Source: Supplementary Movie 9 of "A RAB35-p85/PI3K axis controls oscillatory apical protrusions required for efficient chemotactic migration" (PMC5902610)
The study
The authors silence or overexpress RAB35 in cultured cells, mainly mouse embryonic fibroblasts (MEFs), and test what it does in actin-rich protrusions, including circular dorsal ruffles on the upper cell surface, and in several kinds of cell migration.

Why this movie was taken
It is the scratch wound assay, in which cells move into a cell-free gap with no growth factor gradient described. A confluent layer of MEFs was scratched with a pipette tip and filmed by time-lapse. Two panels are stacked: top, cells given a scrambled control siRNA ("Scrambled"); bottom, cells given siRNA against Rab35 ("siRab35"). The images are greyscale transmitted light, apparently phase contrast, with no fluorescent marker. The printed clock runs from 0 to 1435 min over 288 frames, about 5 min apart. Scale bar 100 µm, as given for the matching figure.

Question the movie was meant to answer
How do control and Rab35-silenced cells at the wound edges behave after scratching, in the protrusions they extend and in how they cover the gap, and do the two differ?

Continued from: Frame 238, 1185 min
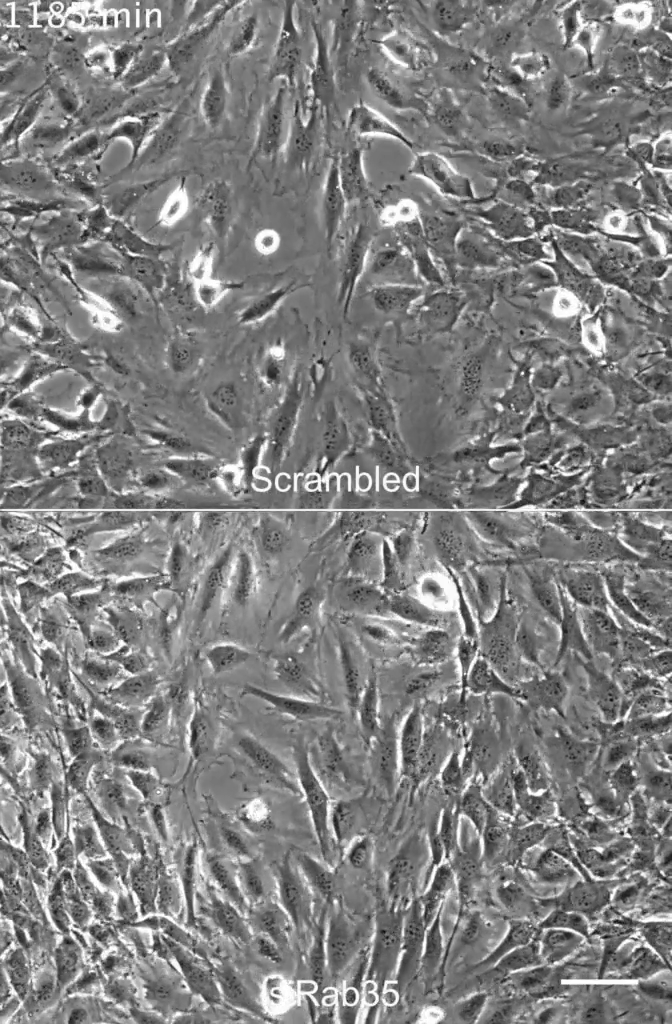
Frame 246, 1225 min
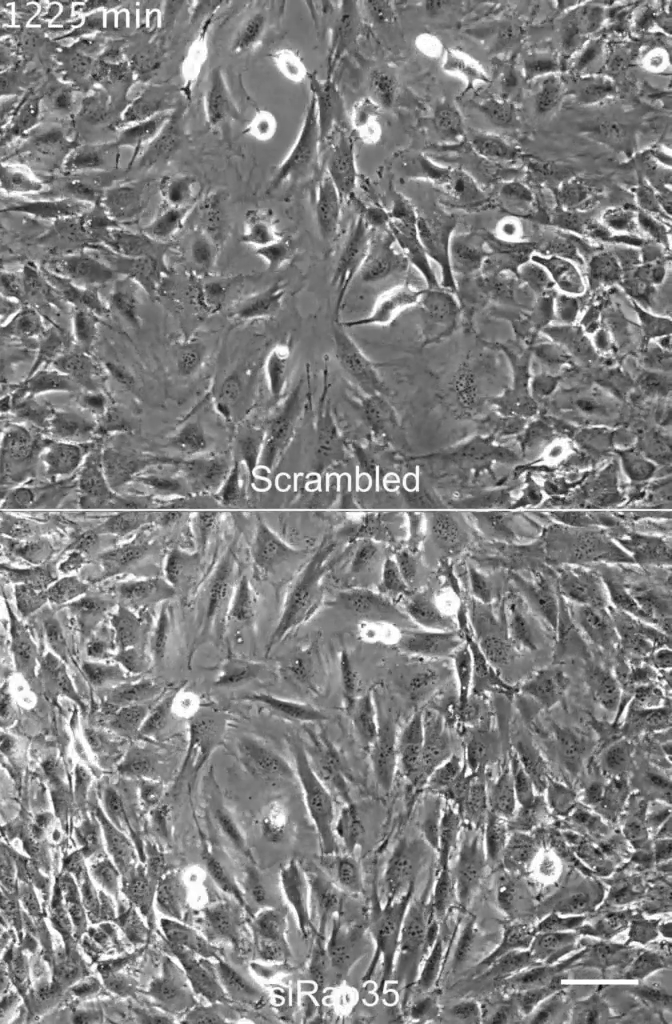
Division is again active in both cultures, and respreading daughters are refilling the space that rounding exposes. In the control gap, the cell that was a smooth sphere at 1180 min is two-lobed by 1195-1200. One half starts to spread by 1205, but the pair is still bright and knobbly-edged at 1225. A neighbour that splits only at 1205 has flattened daughters by 1220, so re-adhesion after furrowing varies even among control cells. One control cell beside the recent opening splits at 1205-1210 while keeping thin arms, and its daughters spread partly into the bare area by 1220. This second case supports incomplete rounding in some dividing cells.

The silenced sheet has resumed dividing. Two cells that round by about 1200 are two-lobed by 1220-1225, a pace similar to these control cells, so Rab35 silencing causes no obvious delay in furrowing; another stays round from 1190 to at least 1220. The persistent silenced opening is finally covered by about 1220, as lamellae and an elongated cell spread across it, so it was slow to fill rather than unable to. New cells round by 1220-1225 in both cultures, including several in the upper control gap, where bare substrate reappears. The joined fronts still hold.

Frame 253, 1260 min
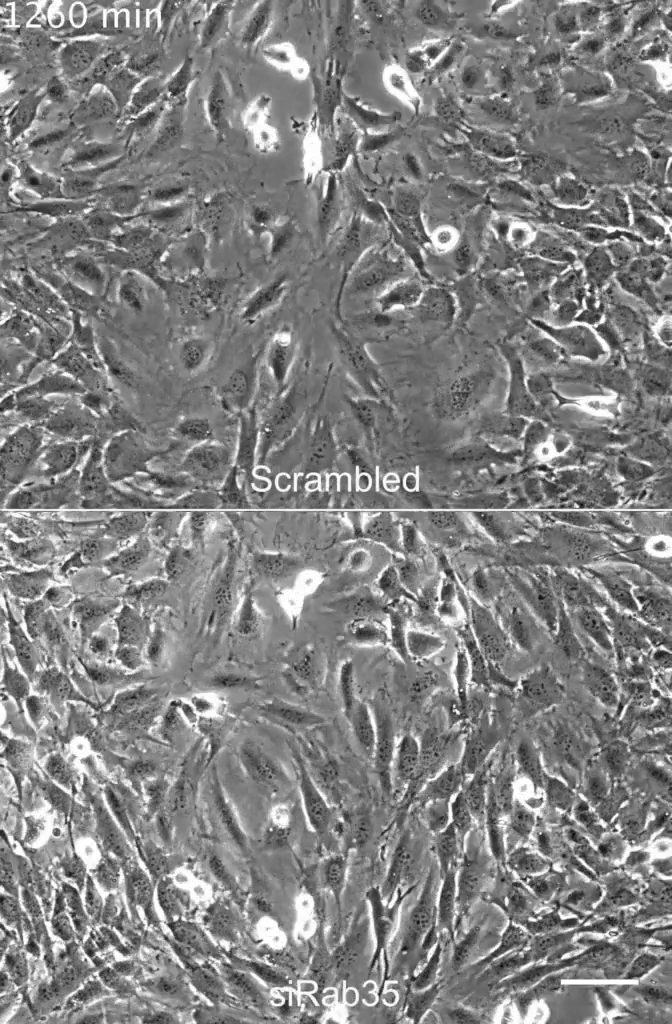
Mitosis now runs through both sheets at once, and cells leave the substrate faster than their daughters return to it. A silenced cell in the former gap is still spread at 1225 min, round by 1230 and two-lobed by 1255. In the upper control gap, a cell round at 1225 is two-lobed by 1250. The silenced cell's timing therefore gives no sign that Rab35 loss slows rounding or furrowing.

Respreading varies more. One silenced pair flattens between 1235 and 1250, and another cell that splits by 1240 has mostly respread by 1260. A third pair, already two-lobed by 1220, is still bright and rounded at 1260. Daughters of a control cell that splits by 1250 are flattening by 1260. The slow pair may be late to rebuild adhesions in a crowded spot, but one case cannot implicate RAB35.

In the upper control gap, a spindle contracts from 1240, joining two dividing neighbours and leaving wide bare substrate. A silenced spindle's withdrawal, from 1235, does the same, so these openings reflect cells detaching to divide rather than fronts retreating.

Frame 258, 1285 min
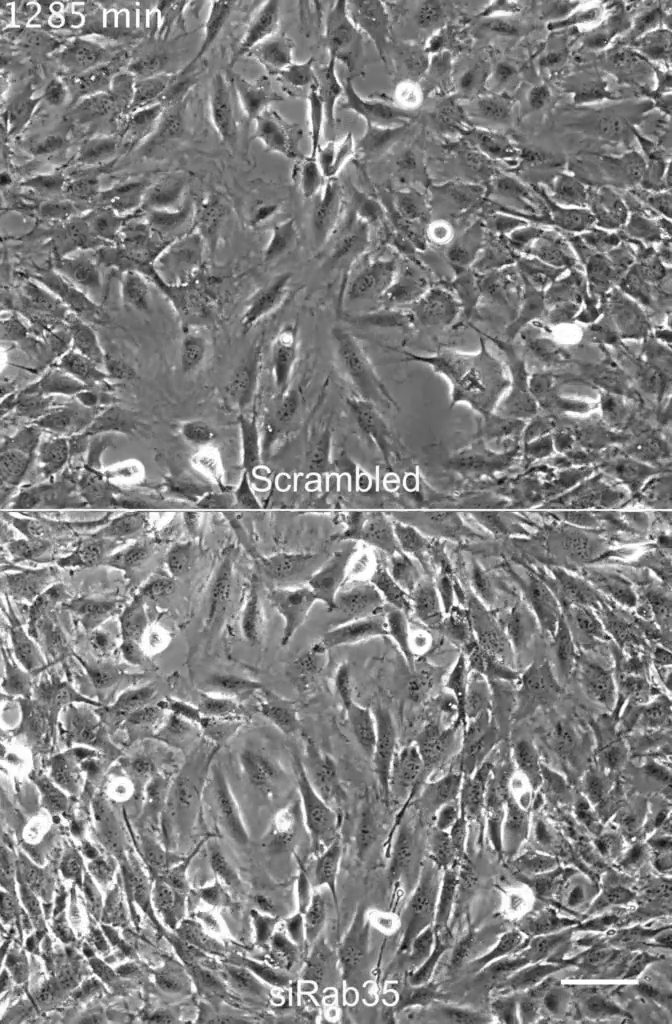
Daughters are rebuilding adhesions while a fresh set of neighbours lets go, so both sheets still cycle between exposed and covered substrate. In the upper control gap, the dividing cells' daughters flatten into many-armed shapes by 1275-1285 min, partly refilling the bare area. The bright silenced pairs low in the former gap also spread, apparently including the slow pair, so its adhesion recovery was late rather than blocked.

New rounding differs in speed. One silenced spindle shortens to a sphere between 1260 and 1265, leaving thin threads along its former axis, probably retraction fibres. Other silenced cells contract from about 1265-1270 and round over roughly 10 minutes. An unusually large, flat control cell withdraws from about 1270, and by 1285 its margin is concave between pointed arms, probably surviving adhesions resisting cortical contraction. A dark, irregular centre hints at condensed chromosomes, but division is not yet visible. This new control opening again shows that bare substrate is no marker of RAB35 loss.

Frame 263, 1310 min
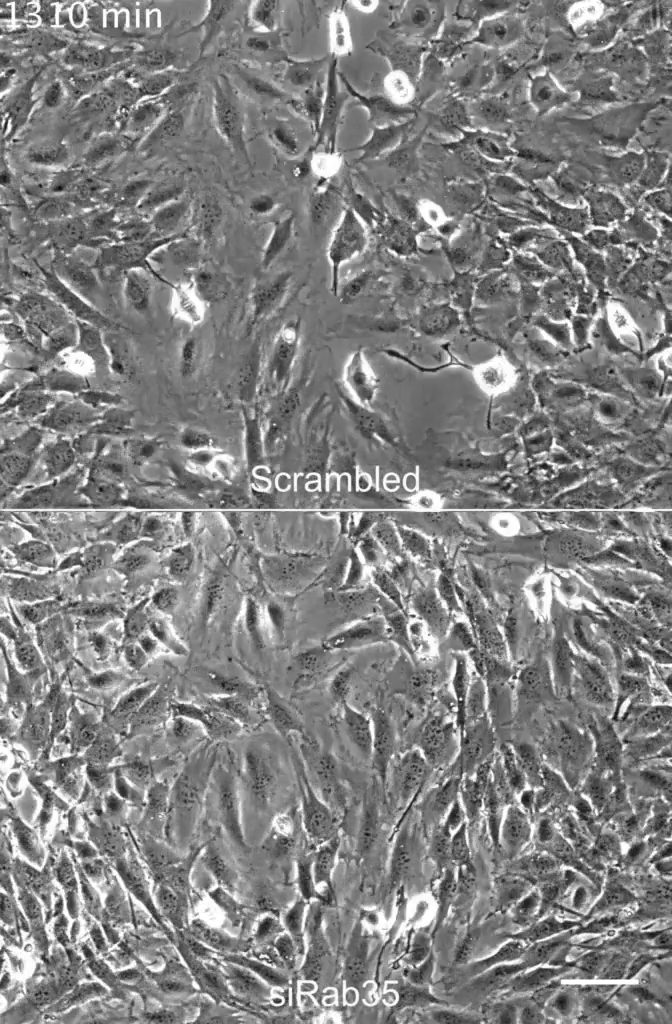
The large control cell completes its withdrawal, supporting mitotic entry, although it has not divided. Its margin pulls in between surviving adhesions until the body is nearly round at 1300 min and bright and spiky by 1305-1310, still tethered by long, thin arms. Starting from such a broad, anchored shape probably makes this slower than the silenced spindle's 5-minute rounding, so that contrast should not be credited to RAB35. Across the same bare patch, a spread control cell contracts within 5-10 minutes, widening it.

The silenced sphere with threads, apparently that spindle, is two-lobed by 1290, and its daughters separate roughly across the threads by 1310. In other cells retraction fibres often orient division along themselves, so crowding may have overridden that cue; one case cannot implicate RAB35.

Other silenced pairs split around 1295 and flatten by 1305. A control cell does so only slightly later, splitting at 1300 and respreading by 1310. Two more silenced neighbours contract from 1300, so both sheets keep cycling.

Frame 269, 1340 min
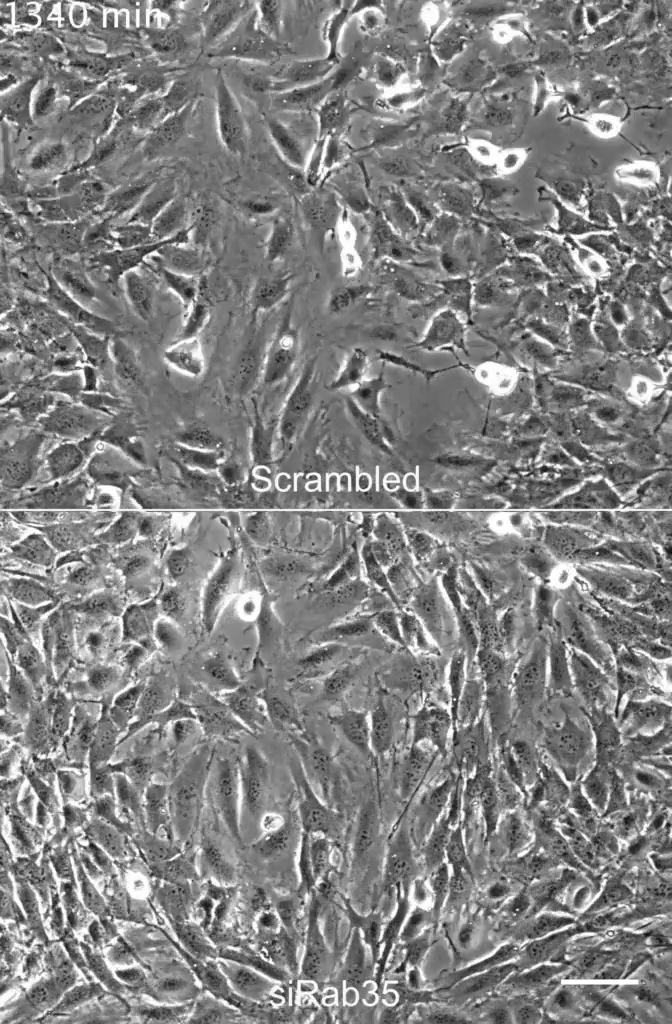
The large control cell is now dividing, which confirms that its slow withdrawal was mitotic entry. It stays round until 1335 min and is two-lobed by 1340, still moored by its long arms. Its neighbour across the bare patch contracts, splits around 1330 without becoming a smooth sphere, and its apparent daughters are spreading by 1340. A control spindle in the former gap shortens by 1325 and is two-lobed by 1335; its daughters separate along its old axis and end threads, as expected if retraction fibres orient the spindle. The silenced cell that divided across its threads differs, but one cell each cannot implicate RAB35.

Several neighbours in the control sheet contract from about 1320, opening new bare substrate. Two of them come to look like a daughter pair but were already separate cells, so some touching pairs counted earlier may not have been divisions.

Silenced cells continue similarly: one spread cell contracts by 1320 and is round by 1340, while a pair two-lobed at 1330 is flattening by 1340.

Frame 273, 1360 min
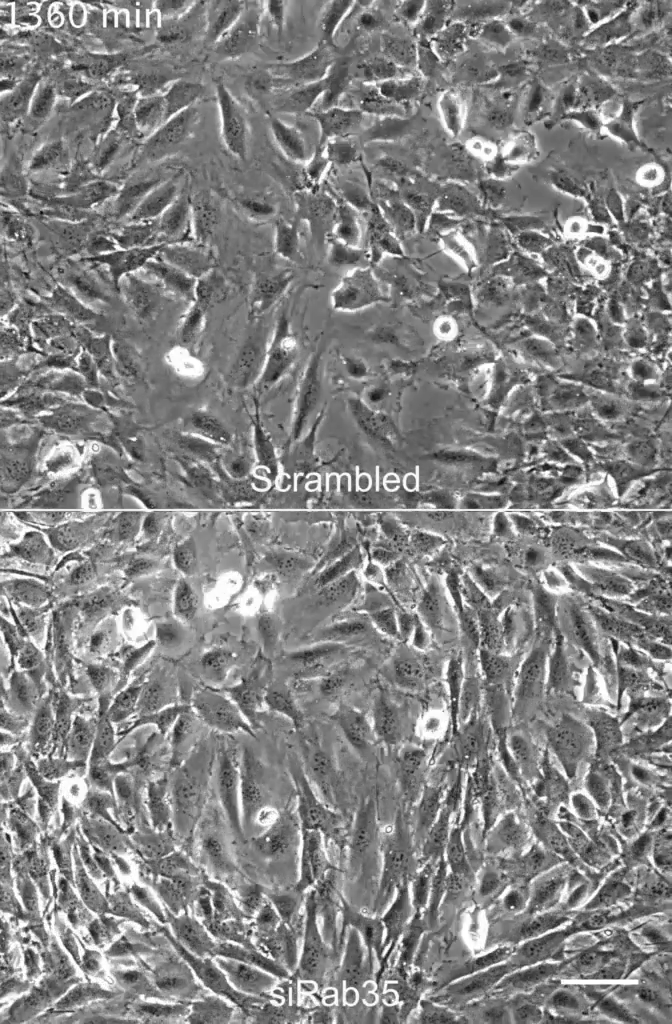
Daughters of the large control cell re-adhere faster than their mother let go. Two-lobed at 1340 min, they send out broad, finger-like protrusions by 1350 and are mostly flat by 1360, partly along the old arms, whereas her withdrawal took about 35 min. Mooring arms probably give daughters ready-made adhesion sites as cortical tension falls. Beside them, a well-spread control cell draws in its margin by 1335 and is a smooth sphere by 1350. That is slower than the silenced spindle's 5 minutes, but close to the spread silenced neighbours that rounded between 1035 and 1050, so a cell's starting shape probably matters more than RAB35 for rounding speed.

The two bright control neighbours that resembled daughters prove to be separate mitoses: one apparently splits at 1350 and is flattening by 1360, when the other becomes two-lobed.

Silenced cells keep a similar pace. A spindle beside a round cell contracts by 1345, and both appear two-lobed by 1355-1360; another round cell splits by 1350 and its daughters are flattening by 1360. Bare patches in both sheets therefore still track division, while the joined fronts hold.

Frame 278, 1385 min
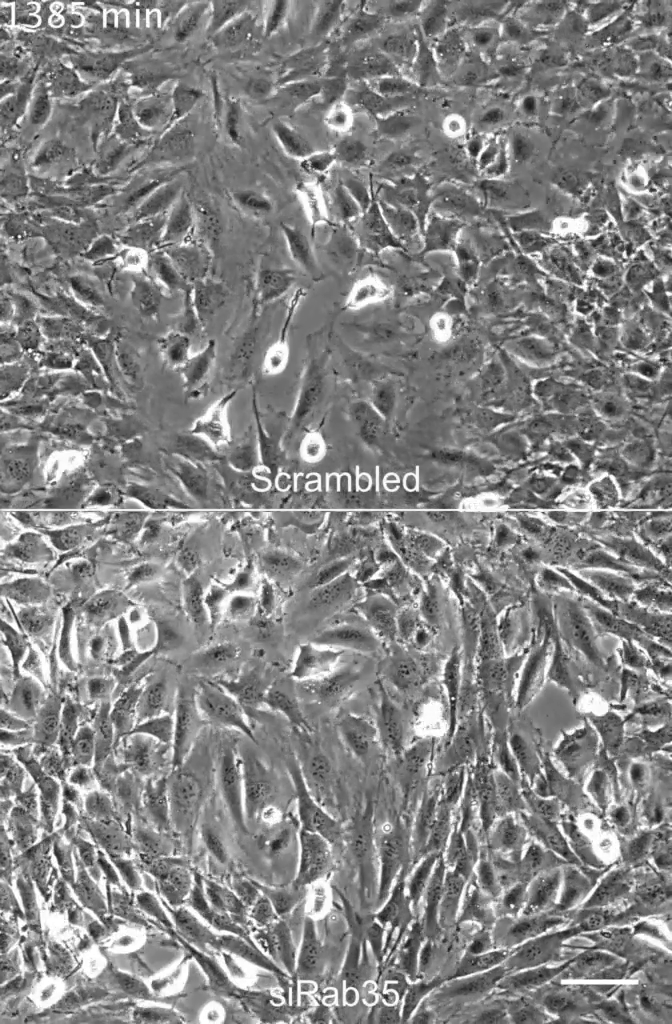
Cells in both sheets keep letting go of the substrate to divide while their neighbours' daughters reclaim it. In the former control gap, one spindle contracts from about 1370 min and by 1385 is a teardrop trailing a long, beaded tether. Rising cortical tension has probably squeezed cytoplasm into the body while one distant adhesion holds. Rounding at both ends would fit mitotic entry better than a crawling cell retracting its tail, but division is not yet visible. A neighbour is round by 1380, whereas a broader, polygonal control cell is still only partly contracted at 1385, so rounding speed varies within the control itself. The control sphere from 1350 begins elongating only at 1385.

The silenced four-body cluster flattens by about 1370-1375, and a spindle that is two-lobed at 1370 has respread by 1380; a control spindle follows almost the same course. Several silenced cells behind one joined front contract from about 1370, baring substrate. The fronts still hold, with no RAB35-dependent difference evident.

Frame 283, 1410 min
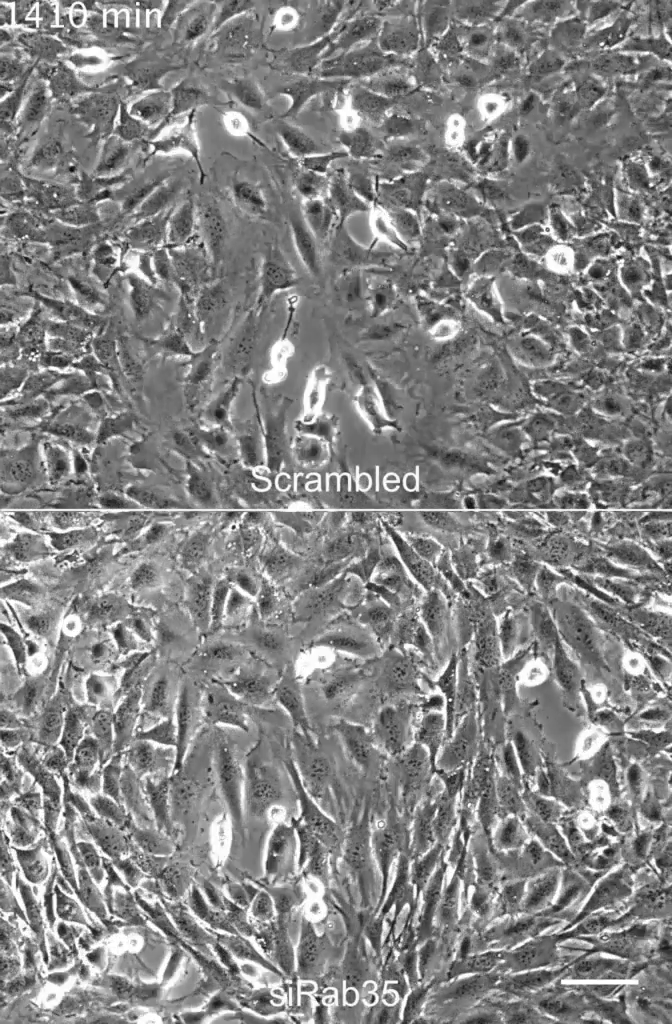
The tethered control teardrop divides, which settles that its shape came from mitotic entry rather than tail retraction. It is a sphere from 1390 to 1400 min, two-lobed by 1405 and separating by 1410 roughly along its remaining tether, as expected if retraction fibres cue the spindle. A nearby angular control cell shows the other style: it splits at 1390 without becoming fully round, and its daughters are nearly flat by 1400.

Fresh mitotic entries probably follow. A control spindle higher in the former gap contracts by 1395 and is rounded by 1400-1405, still tethered, while three other well-spread control cells withdraw from about 1400, baring substrate.

Silenced cells do the same. Two at the margins of the opening bared by 1385 behind one joined front have contracted by 1390-1400 and widen it. Where the older persistent opening had been covered, one covering cell contracts by 1400 and another by 1410, baring that substrate again, so both openings follow rounding. Elsewhere, one silenced cell is two-lobed by 1400, another rounds by 1405 and is two-lobed by 1410, and a bright cluster has respread. The fronts hold, with no Rab35-dependent difference evident.

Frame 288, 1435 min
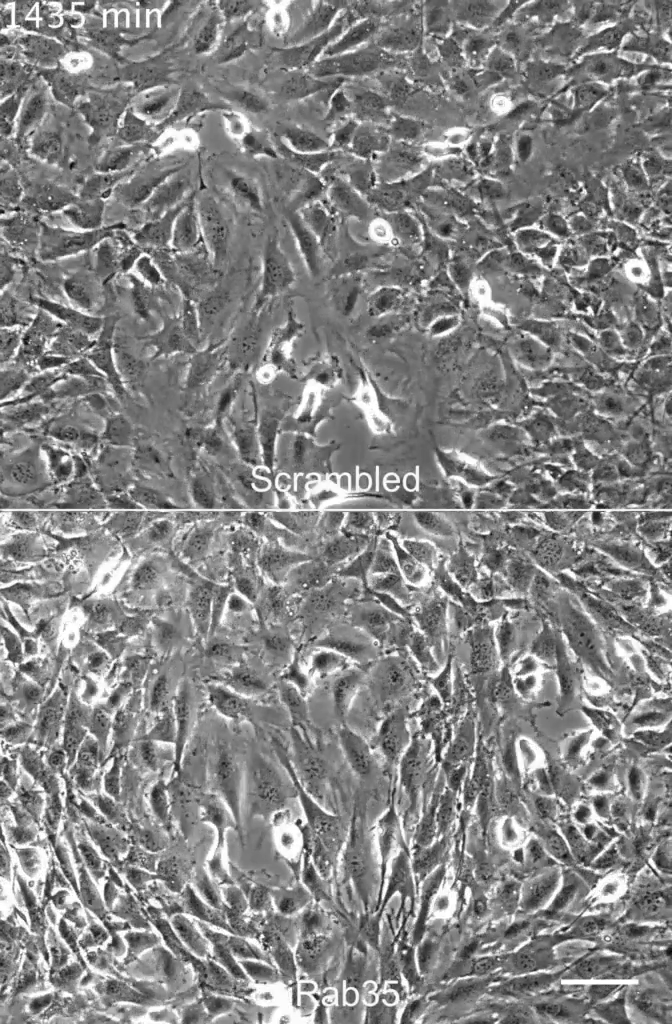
The movie ends with both gaps bridged and both sheets still dividing within the space they crossed. At the silenced opening bared since 1385, the upper rounded cell becomes two-lobed by 1420 min and its neighbour apparently splits at about 1425. Their daughters are flattening by 1435 and shrinking the bare patch, so the widening at 1410 was temporary. Where the older opening has been bared again, one contracted cell splits by about 1420 and its daughters begin to spread, while the other is still round.

In the control, the teardrop's tether-side daughter spreads along the old process by 1435, while its sister is still a small sphere. Remaining adhesions may therefore speed re-attachment for the daughter that inherits them. A control cell higher in the former gap splits by 1420 and its daughters are beginning to flatten, while a tethered control cell becomes a sphere by 1425-1435. Silenced spindles likewise divide or round.

Overall, Rab35-silenced cells can still protrude, repolarise, close the gap and divide. No migration difference stands out, but one field each, unequal starting gaps and unmeasured knockdown leave modest effects possible, and division contributed to late coverage.

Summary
Scratching gave the mouse fibroblasts a free edge, where loss of neighbours normally releases Rac- and Arp2/3-driven lamellae from contact restraint. At 0 min both gaps were bare, about 650 µm wide in the control and 590 µm in the silenced culture. Edge cells first advanced mainly by extending lamellae (to about 125 min). By 270 min cell bodies followed, and from about 450 min some cells moved as individuals. Around 720-810 min spindle-shaped cells turned into the gap, probably as new lamellae displaced their old axis. The gaps averaged roughly 80-90 µm by 810 min. The silenced gap was bridged by about 935 min and the last control pocket by about 1055, with cells settling side by side as expected from contact inhibition.

Scattered cells divided from about 220-270 min, behind the fronts and, at 410-590 min, at the edges of both cultures. From about 1000 min many more cells in both sheets rounded, split and respread, including cells inside the former gap. Rounding bared substrate, which daughters and neighbours recovered. At 1435 min both gaps were bridged, with small patches open and divisions continuing.

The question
Partly answered. Control and Rab35-silenced edge cells behaved alike: both extended broad or ragged lamellae, turned into the gap and bridged it. By 810 min the control had covered about 560 µm and the silenced culture about 510 µm, counting both edges. The silenced gap narrowed faster up to 270 min (about 200 against 145 µm), partly perhaps by scratch-disturbed cells respreading, and the control narrowed faster afterwards (about 415 against 305 µm to 810 min). Opposite leads within one field do not show a consistent effect, and the silenced gap's earlier closure must be weighed against its narrower start. Rab35 silencing therefore did not prevent protrusion, repolarisation or closure here. Openings inside the sheets mostly followed cell rounding in both cultures, so they are no evidence of lost cohesion. The movie cannot exclude modest effects, because it shows one field per condition, knockdown is not shown, edges vary, and phase contrast cannot resolve ruffles or actin dynamics reliably.

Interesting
1. Division surged about 17-20 h into filming in both cultures, rising first in the silenced sheet and then in the control, where rounded cells went from about one or none at a time to about five or more. Released contact inhibition or medium change may have restarted quiescent cells together. The surge is clear, its cause uncertain. FUCCI reporters, EdU pulses and unscratched controls would test this; blocking proliferation would show how much closure needs it.

2. Some cells divided while keeping long arms, and daughters often respread along them (control, 1310-1360 and 1405-1435 min). In other cells retraction fibres help orient the spindle and guide daughters back over the mother's footprint (PMC7614879), so retained adhesions may do this here. I am confident of the tethers, moderately of respreading, less of orientation, since one silenced cell split across its threads. Imaging integrin, actin and chromosomes while laser-cutting tethers would test both.

3. Along one silenced edge, spindles aligned parallel to the wound yet moved forward, apparently through side lamellae (810 min). Rim tension, crowding or substrate scratches could align them. The alignment is clear; a RAB35 link is unsupported, as control cells also aligned. Orientation analysis across replicates, traction maps and myosin inhibition would help.

